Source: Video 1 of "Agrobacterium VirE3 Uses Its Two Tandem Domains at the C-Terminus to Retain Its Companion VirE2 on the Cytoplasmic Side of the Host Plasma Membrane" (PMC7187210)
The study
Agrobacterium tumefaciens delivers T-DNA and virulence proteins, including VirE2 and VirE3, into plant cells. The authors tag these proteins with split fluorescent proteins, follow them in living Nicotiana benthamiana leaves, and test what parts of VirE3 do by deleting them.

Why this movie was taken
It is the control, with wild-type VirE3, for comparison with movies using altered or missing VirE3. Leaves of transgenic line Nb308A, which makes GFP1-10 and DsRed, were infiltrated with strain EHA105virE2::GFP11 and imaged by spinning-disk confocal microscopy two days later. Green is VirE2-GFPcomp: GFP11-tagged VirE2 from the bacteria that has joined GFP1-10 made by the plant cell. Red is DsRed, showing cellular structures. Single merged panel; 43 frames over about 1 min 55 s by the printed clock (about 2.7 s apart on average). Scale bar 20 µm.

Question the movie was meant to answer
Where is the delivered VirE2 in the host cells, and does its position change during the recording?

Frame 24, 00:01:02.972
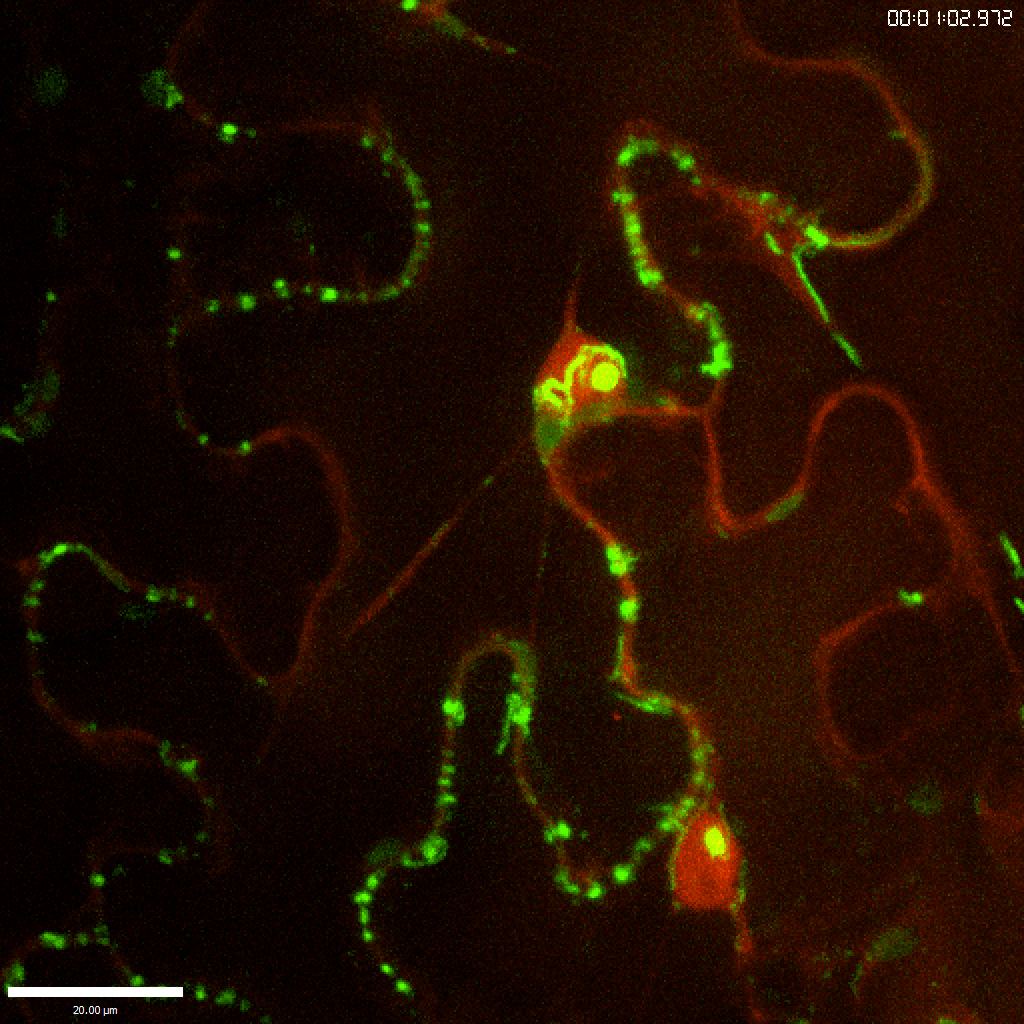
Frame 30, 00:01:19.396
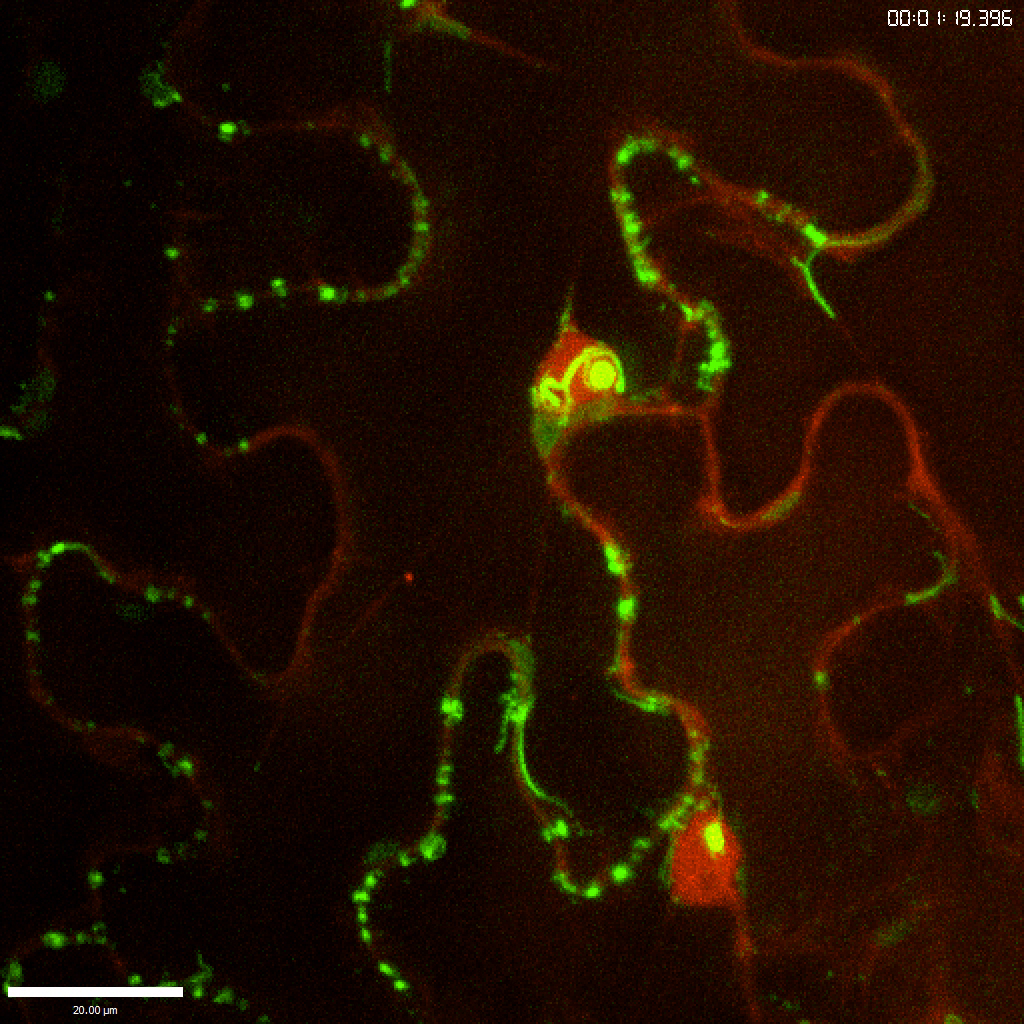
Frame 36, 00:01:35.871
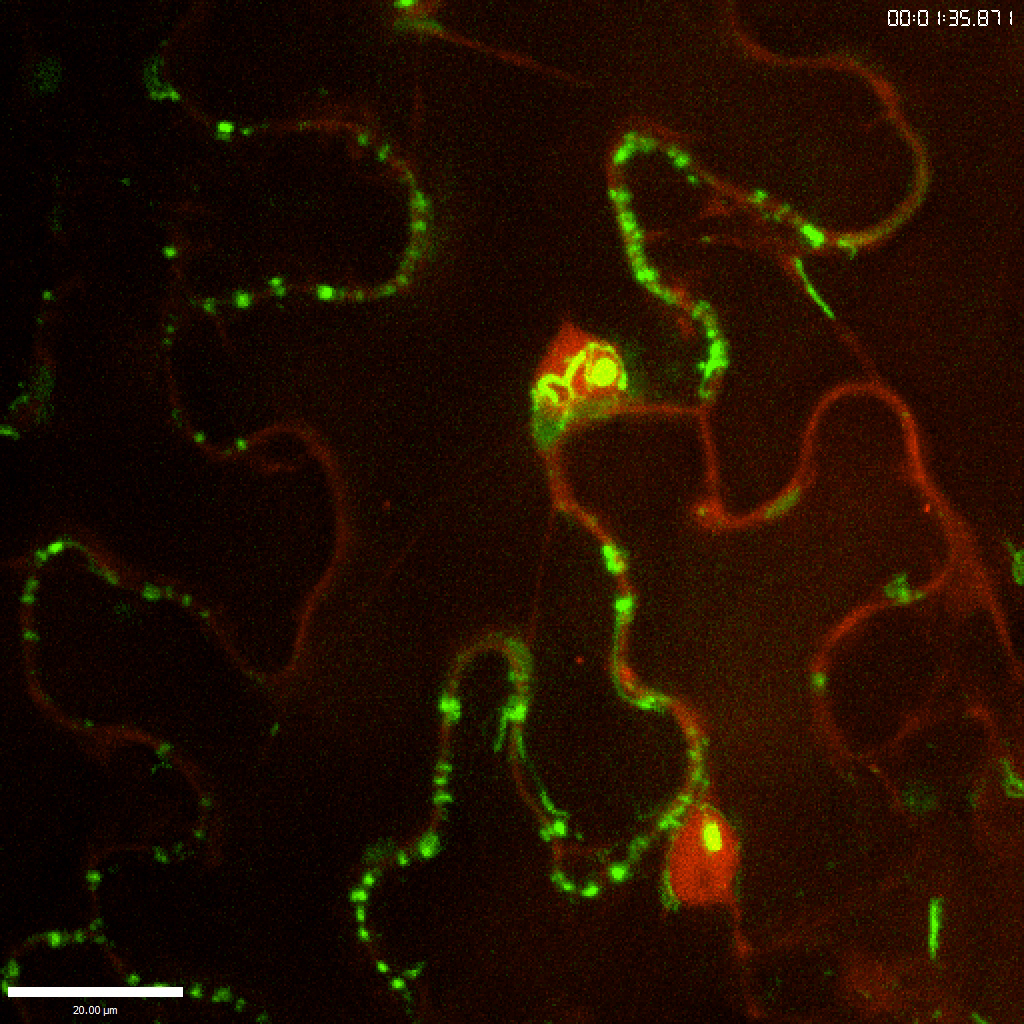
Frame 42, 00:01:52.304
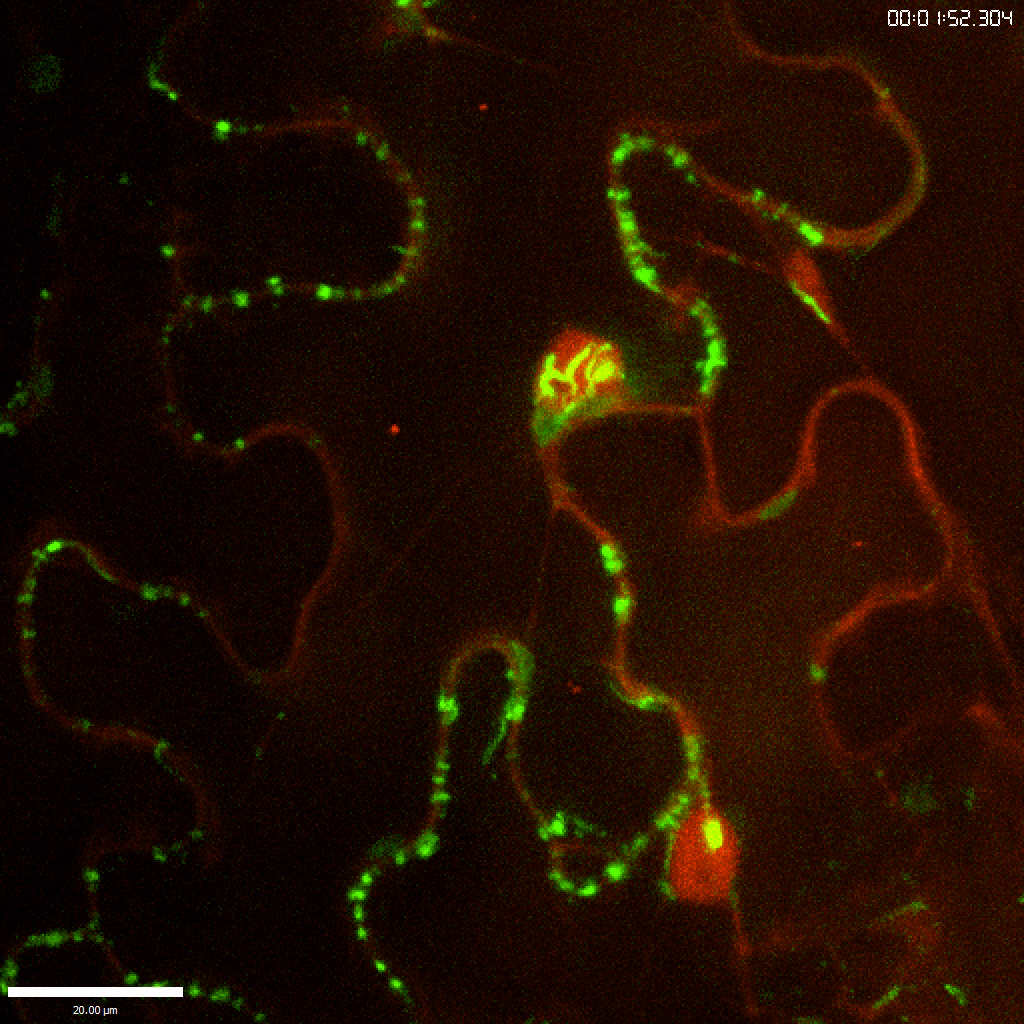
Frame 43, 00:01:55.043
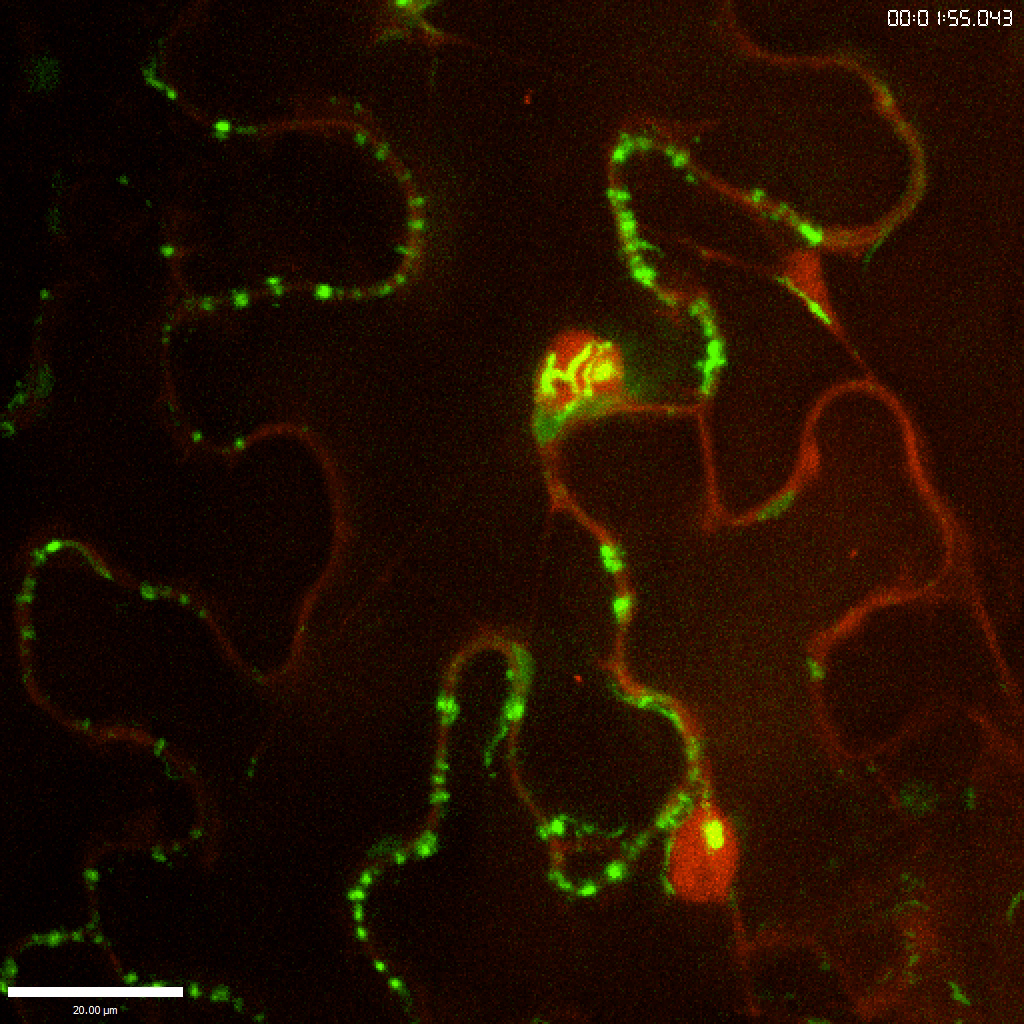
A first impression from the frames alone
The compact body shrinks to a core with curved filaments around it, as if it were a wound-up filament. Seen: a smooth bright disc for most of the movie becomes a small core with ring-like and sinuous filaments beside it from about 1:38. Inference: the body may be a coil or spool of VirE2 filament, not a VirE2-filled nucleolus, and may be partly unwinding or turned to show its structure. The hook in the right-hand cell that opens from and refolds into a patch shows that compact patches can be folded filaments in these cells. A nuclear turn or depth shift is the simpler explanation of the timing.

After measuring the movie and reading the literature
Nuclear VirE2 ball probably leaves focal plane
In one plant nucleus a bright round lump of the bacterial protein VirE2 seems to shrink and show threads around it, but threads were there at least 10 frames earlier, and the shrinkage is better explained by the nucleus turning or moving out of focus than by a ball of thread unwinding.

The first reader saw a compact VirE2 body in the central nucleus shrink to a core with curved filaments beside it, and suggested a wound-up filament, perhaps unwinding. No z-stack, unclipped signal or nucleolar marker exists, so the cause can only be inferred, from one body in one nucleus.

The shrinkage is real: the thresholded disc is nearly steady until frame 36, then falls from 515 to 146 pixels by frame 43. The filaments are also real. The link between them fails. In frames 16-17 a green strand runs down the cytoplasmic thread above the nucleus; in frame 18 an arc lies along the nuclear margin; an inner ring follows by frames 22-26. Signal around the disc more than triples by frame 30 while the disc keeps its own.

When the disc shrinks, filament signal beside it does not grow: the left inner sector stays at 54-55k, and the arc and clear sides fall. The whole nucleus changes in the same frames. Its left filament loses its former shape (correlation 0.95 to 0.53), its DsRed apex fades and its outline contracts. The disc's radii need a shift of under 1 um, and its edge softens about as a clipped-sphere simulation predicts.

Some measurements do not favour this reading. Green in the whole nuclear box falls only 3%, so movement of signal to elsewhere in the box is not excluded, although outside strands also enter it. Wall patches stay correlated, so a large focus jump is unlikely and a local turn of the nucleus must be assumed. Edge width was nearly as large at frame 13. In-plane shrinkage of the body cannot be fully separated.

In the two other movies, 0 of 7 nuclear bodies became core plus ring, while 7 of 7 ended smaller than they began; the body of the main movie's second nucleus also shrank, 364 to 241 pixels, with only a thin tail and side lines earlier. Apparent shrinkage is thus common, from drift, bleaching or turning.

The reader's doubt about a VirE2-filled nucleolus has limited support: in two other nuclei a DsRed-poor spot lies apart from the body, but in the central nucleus the test is weak. Solid aggregate or packed coil remains open, because the disc is saturated.

The paper uses the movie for border localisation, and Fig. 4A does not resolve such bodies. Nuclear VirE2 filaments are already known. A low-exposure z-stack with a nucleolar marker would decide.

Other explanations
Causes of the shrinkage (with the best explanation, these sum to 100%):
1. Partial unwinding of a coiled filament, about 7%. For: lines touch the core in frames 37-43; VirE2 makes filaments; whole-box signal nearly conserved. Against: filaments came first, at least one down a cytoplasmic strand; adjacent filament sector gains nothing (54k -> 55k).
2. The body itself shrinks or dissolves in the plane, about 8%. For: the slow earlier loss. Against: simultaneous change of the rest of the nucleus. Not separable without z.
3. Bleaching or display scaling alone, about 2%. Against: abrupt from frame 37 while the left filament sum stays 502k -> 494k. It may add to slow losses elsewhere.
4. Other, about 5%.
Identity of the body (a separate question): solid aggregate or packed coil cannot be told because of clipping. VirE2-filled nucleolus about 15%. Against it: in 2 nuclei with a usable local measure, a DsRed-poor spot (likely nucleolus) lies apart from the green body: main nucleus 2 red 135 vs 162, movie 2 left nucleus 86 vs 123. In the central nucleus, the one at issue, the faint lower-left spot is only 4-9% below its surround and contaminated by filament and nuclear edge, so the test is not decisive there. For it: disc bleed-corrected DsRed is about 20% below nucleoplasm, though filaments show the same.

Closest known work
Nearest opened: PMC8213393 (passages), which reports that Li et al. 2014 saw Agrobacterium-delivered VirE2-GFP as filaments, mainly cytoplasmic with a few in the nucleus. Same: delivered split-GFP VirE2, nuclear filaments. Left as new: only the compact body beside filaments, seen in still form; the unwinding is not supported.
PMC5824935 (passages): VirE2 moves to the nucleus along ER/actin; same as the strand arriving in frames 16-18; no coil in the passages read.
PMC3937733 (passages): VirE2 filaments or dots in yeast, associated with microtubules; no nuclear spool in the passages read.
PMC2253637 (passages): VirE2 compacting ssDNA; molecular scale.
The primary 2014 paper could not be opened: PMC4282531 and PMC5362186, tried from memory, were not in the open collection, so its images are unchecked.

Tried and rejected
Narrowed after rechecking: my first claim that all signal around the disc falls with it. In fixed sectors the left filament side is flat, and the whole box falls only 3%; the 31% fall applies to the 24 px circle only. Automatic search for the darkest DsRed point mostly picked nuclear edges and was discarded, except main nucleus 2. Local measures for movie 2 top-left and movie 3 centre landed on an edge or background and were discarded. Edge width alone was too noisy. First crop and first view of nucleus 2 were cut off and redone.

